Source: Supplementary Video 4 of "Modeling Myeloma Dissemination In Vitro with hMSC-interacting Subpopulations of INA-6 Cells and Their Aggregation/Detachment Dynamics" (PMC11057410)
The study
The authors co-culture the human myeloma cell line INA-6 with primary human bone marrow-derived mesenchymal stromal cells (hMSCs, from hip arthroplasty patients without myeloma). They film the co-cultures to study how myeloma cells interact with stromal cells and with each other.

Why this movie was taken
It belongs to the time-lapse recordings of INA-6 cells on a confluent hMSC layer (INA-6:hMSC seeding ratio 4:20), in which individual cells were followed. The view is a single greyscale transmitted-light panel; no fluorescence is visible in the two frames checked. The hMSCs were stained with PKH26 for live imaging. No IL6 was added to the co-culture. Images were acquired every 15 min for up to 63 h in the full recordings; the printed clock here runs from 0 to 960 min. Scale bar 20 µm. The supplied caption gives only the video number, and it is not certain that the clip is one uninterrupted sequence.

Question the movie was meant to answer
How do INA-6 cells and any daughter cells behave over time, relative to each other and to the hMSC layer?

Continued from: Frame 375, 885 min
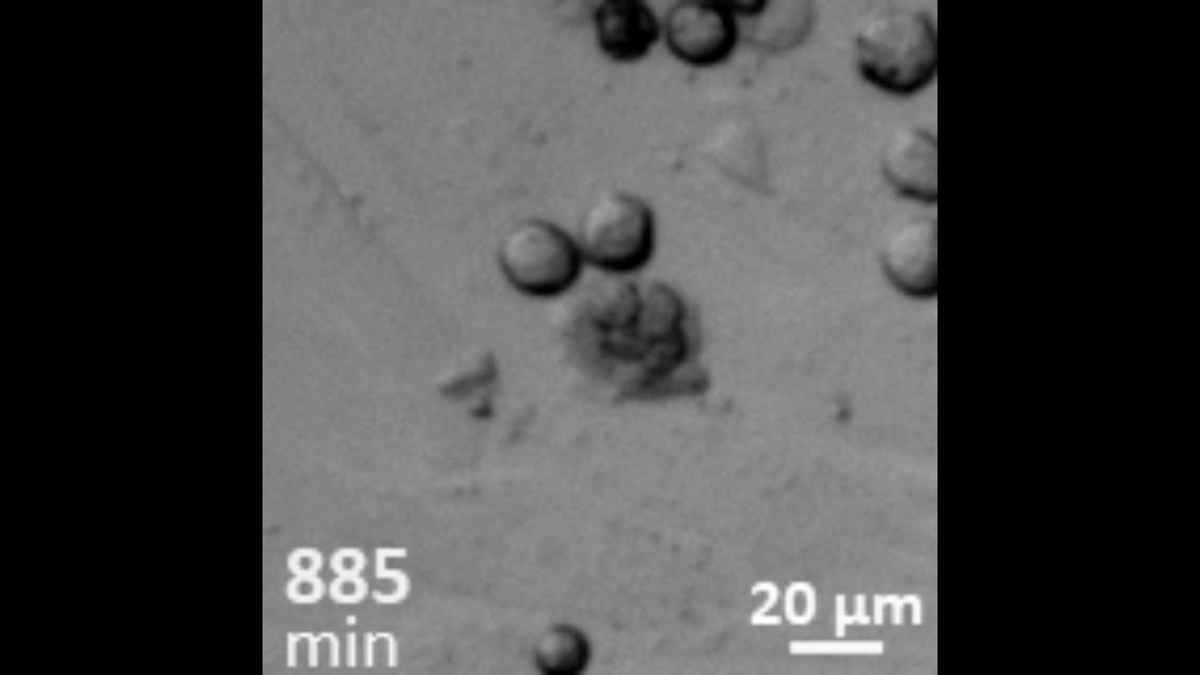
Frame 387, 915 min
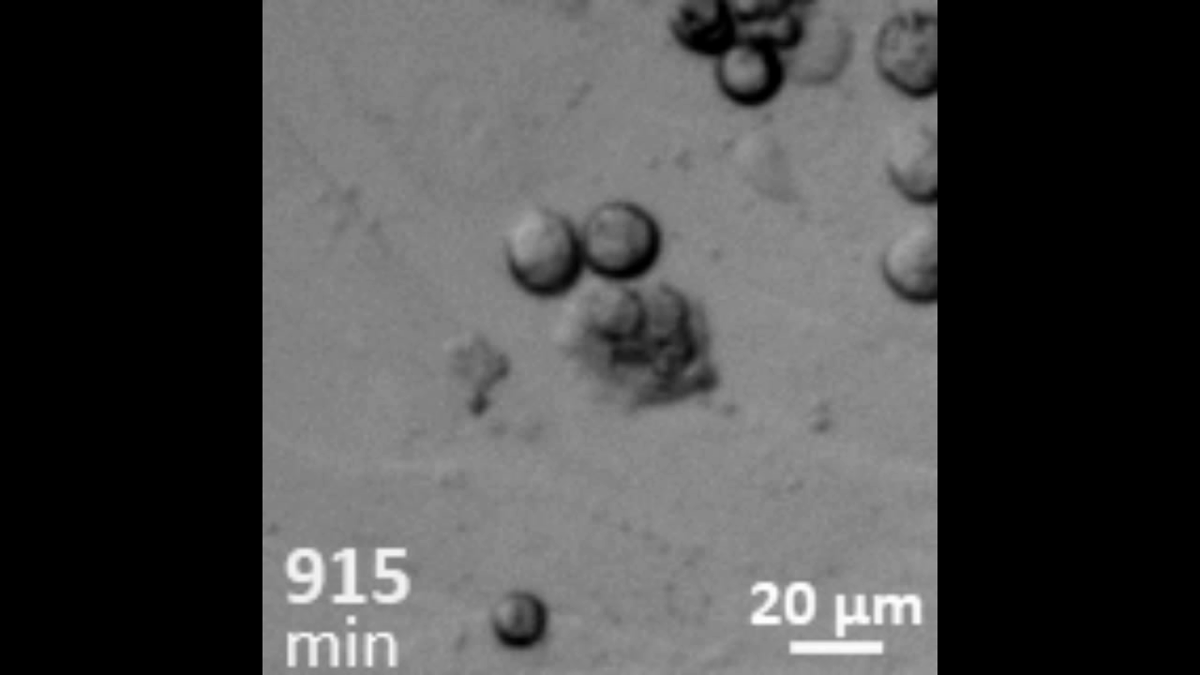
The original sister cells stay joined about 13.7 hours after division, and the stretched look of their junction eases. By 900 min the inner sister has lost its corner and bump and is round again; by 915 min their centres are slightly closer, about 16–17 µm apart, and the axis has turned by about 10°. The outer sister becomes an oval roughly 19 by 15 µm, through cortical remodelling or tilt. A link that gives and recovers fits elastic adhesion, though a midbody remains possible. The remnant shifts about 2 µm, still against or very near them.

The ballooning cell, its rounded neighbour and the shrunken cell travel about 11–17 µm in broadly the same direction as a loose cluster, probably held by sticky surfaces and carried passively. The neighbour stays small and dense-rimmed, which keeps early apoptosis likely. The small cell opposite moves about 11 µm the other way. One faint hMSC ridge loses definition, so stromal motion may contribute.

The gap between the probable new daughters widens a little, to about 5 µm, while the upper one becomes wrinkled. The lumpy cell beside them turns speckled, from vacuoles, early damage or focus.

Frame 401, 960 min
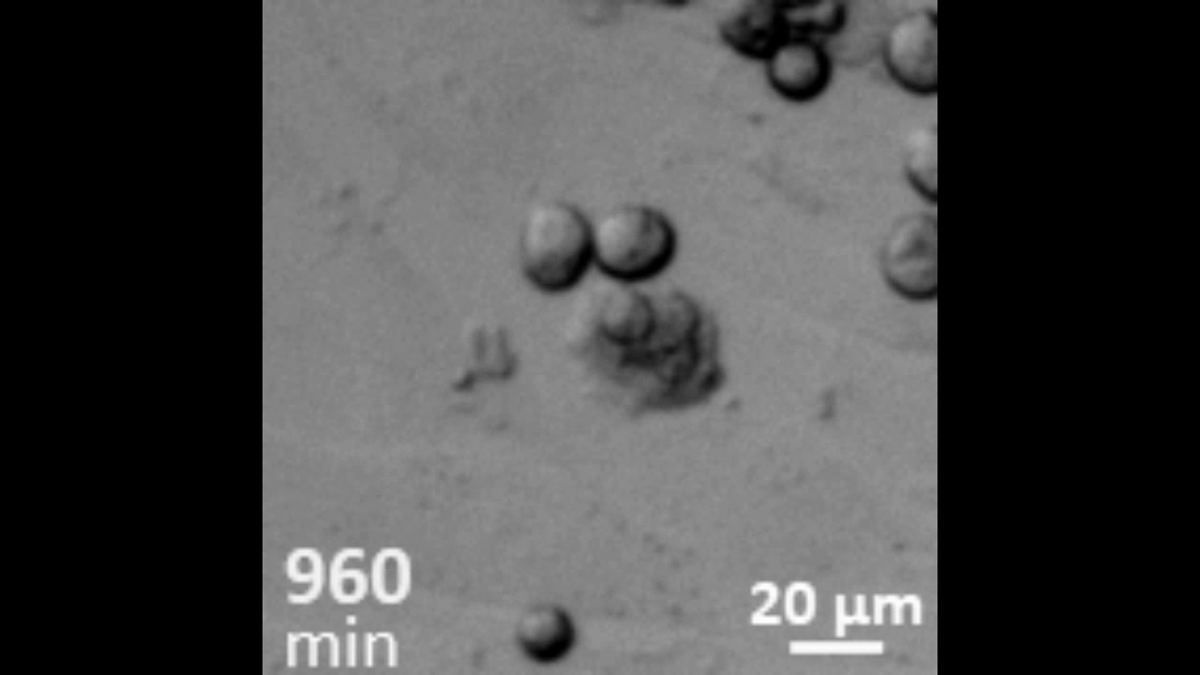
The original sister cells are still joined when the record ends, about 14.5 hours after division, through a link that still flexes. The outer sister tapers at 930 min and returns to an oval by 945 min as the axis turns roughly 10°. Centres stay about 17 µm apart. Such lasting contact favours homotypic adhesion, though without labelled adhesion molecules or midbody the link remains unidentified. Both sisters and the remnant shift only about 3 µm.

The rounded cell and its shrunken neighbour jump about 10 µm together between 930 and 945 min, then nearly stop, so they probably stick to each other and are carried passively. The pale balloon becomes faint beside them; rupture, focus or overlap could explain this. Faint hMSC ridges also change, so stromal movement may contribute.

The speckled cell regains a smooth surface, making vacuoles or early damage less likely than I suggested. The probable second pair of daughters remains separate, so sister attachment may vary between divisions.

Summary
The co-culture is a small bone marrow niche: hMSCs supply survival signals and adhesion ligands, probably not IL6 alone, since INA-6 cells with marrow stroma survive independently of IL6 (PMC4081546). The central INA-6 cell rounds up by 75 min and divides between 75 and 90 min. Its daughters stay joined for about 14.5 hours, to 960 min, in two phases. From 135 to about 510 min one daughter rolls around the other: it swings 70° by 150 min, circles most of the way round between 195 and 315 min (about 260°) in steps of up to 18 µm, then mounts and tumbles over its sister (375–465 min). After 510 min the rolling stops and the axis only drifts and rocks, from about 45° to near level. The daughters also grow by 1–2 µm in width, which explains at least part of the rise in spacing from about 14–15 to 17 µm.

A much larger body remodels, swells from about 165 min, balloons, and almost certainly loses membrane integrity between 300 and 330 min. Its remnant reaches the sisters by 570 min and stays against or very near them. A dense, ragged body at the upper edge also balloons from 495 min, and its neighbour blebs at 810 min and stays shrunken, probably early apoptosis. A second probable division (by 810 min) yields cells that part by 885 min.

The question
Relative to each other, the followed daughters stay together from 90 to 960 min. Relative to the hMSCs, they seem to behave differently. From 135 to 435 min one usually shifts only 1–3 µm per step while its sister circles it and rides on top. The simplest reading, held with moderate confidence, is that one daughter kept its grip on the stroma while the other was born without one, was held only by its sister, and gained its own hold about seven hours after division. In a companion movie of the same study (Supplementary Video 3), another pair keeps its axis within about 40° for nine hours and never stacks, as if both daughters were anchored; rolling is therefore not what every pair does here.

A daughter that loses its stromal hold while bound to its sister could detach if that link failed, but neither followed daughter is seen to let go. The stromal cells are nearly invisible, so attachment is inferred from motion, identities are uncertain after the stacking at 450 min, and the remnant may have helped steady the pair. One pair cannot establish a rule, and the second probable pair separates slightly.

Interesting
First, the sister link survives circling and tumbling. It could be a small adhesive patch or an uncut bridge. Detached normal fibroblasts can remain bridged for many hours, whereas Ras-transformed ones finish abscission without attachment (PMC6702736), so a rolling, unattached daughter might delay its own separation. I favour adhesion, with moderate confidence. Labelled tubulin and a midbody marker would show when abscission occurs; cutting the bridge by laser, or blocking candidate adhesion molecules, would test which link holds the pair.

Second, the large body shows two or three rounded granular bodies after rupture (480, 795 and 960 min), and granular masses before it. It may have been a multinucleated giant cell, perhaps from failed cytokinesis or fusion, or several failed cells clumped together. Confidence in multinucleation is low. The recorded PKH26 signal would help distinguish stromal from myeloma origin; nuclear and membrane dyes with a viability dye would count nuclei and time the rupture.

Third, the remnant swings around one sister between 705 and 750 min and remains beside the pair. Released DNA or matrix might glue dead material to living cells and help clusters form. Confidence is low to moderate, since snagging or hMSC movement could do this. DNA staining and DNase treatment would test it.

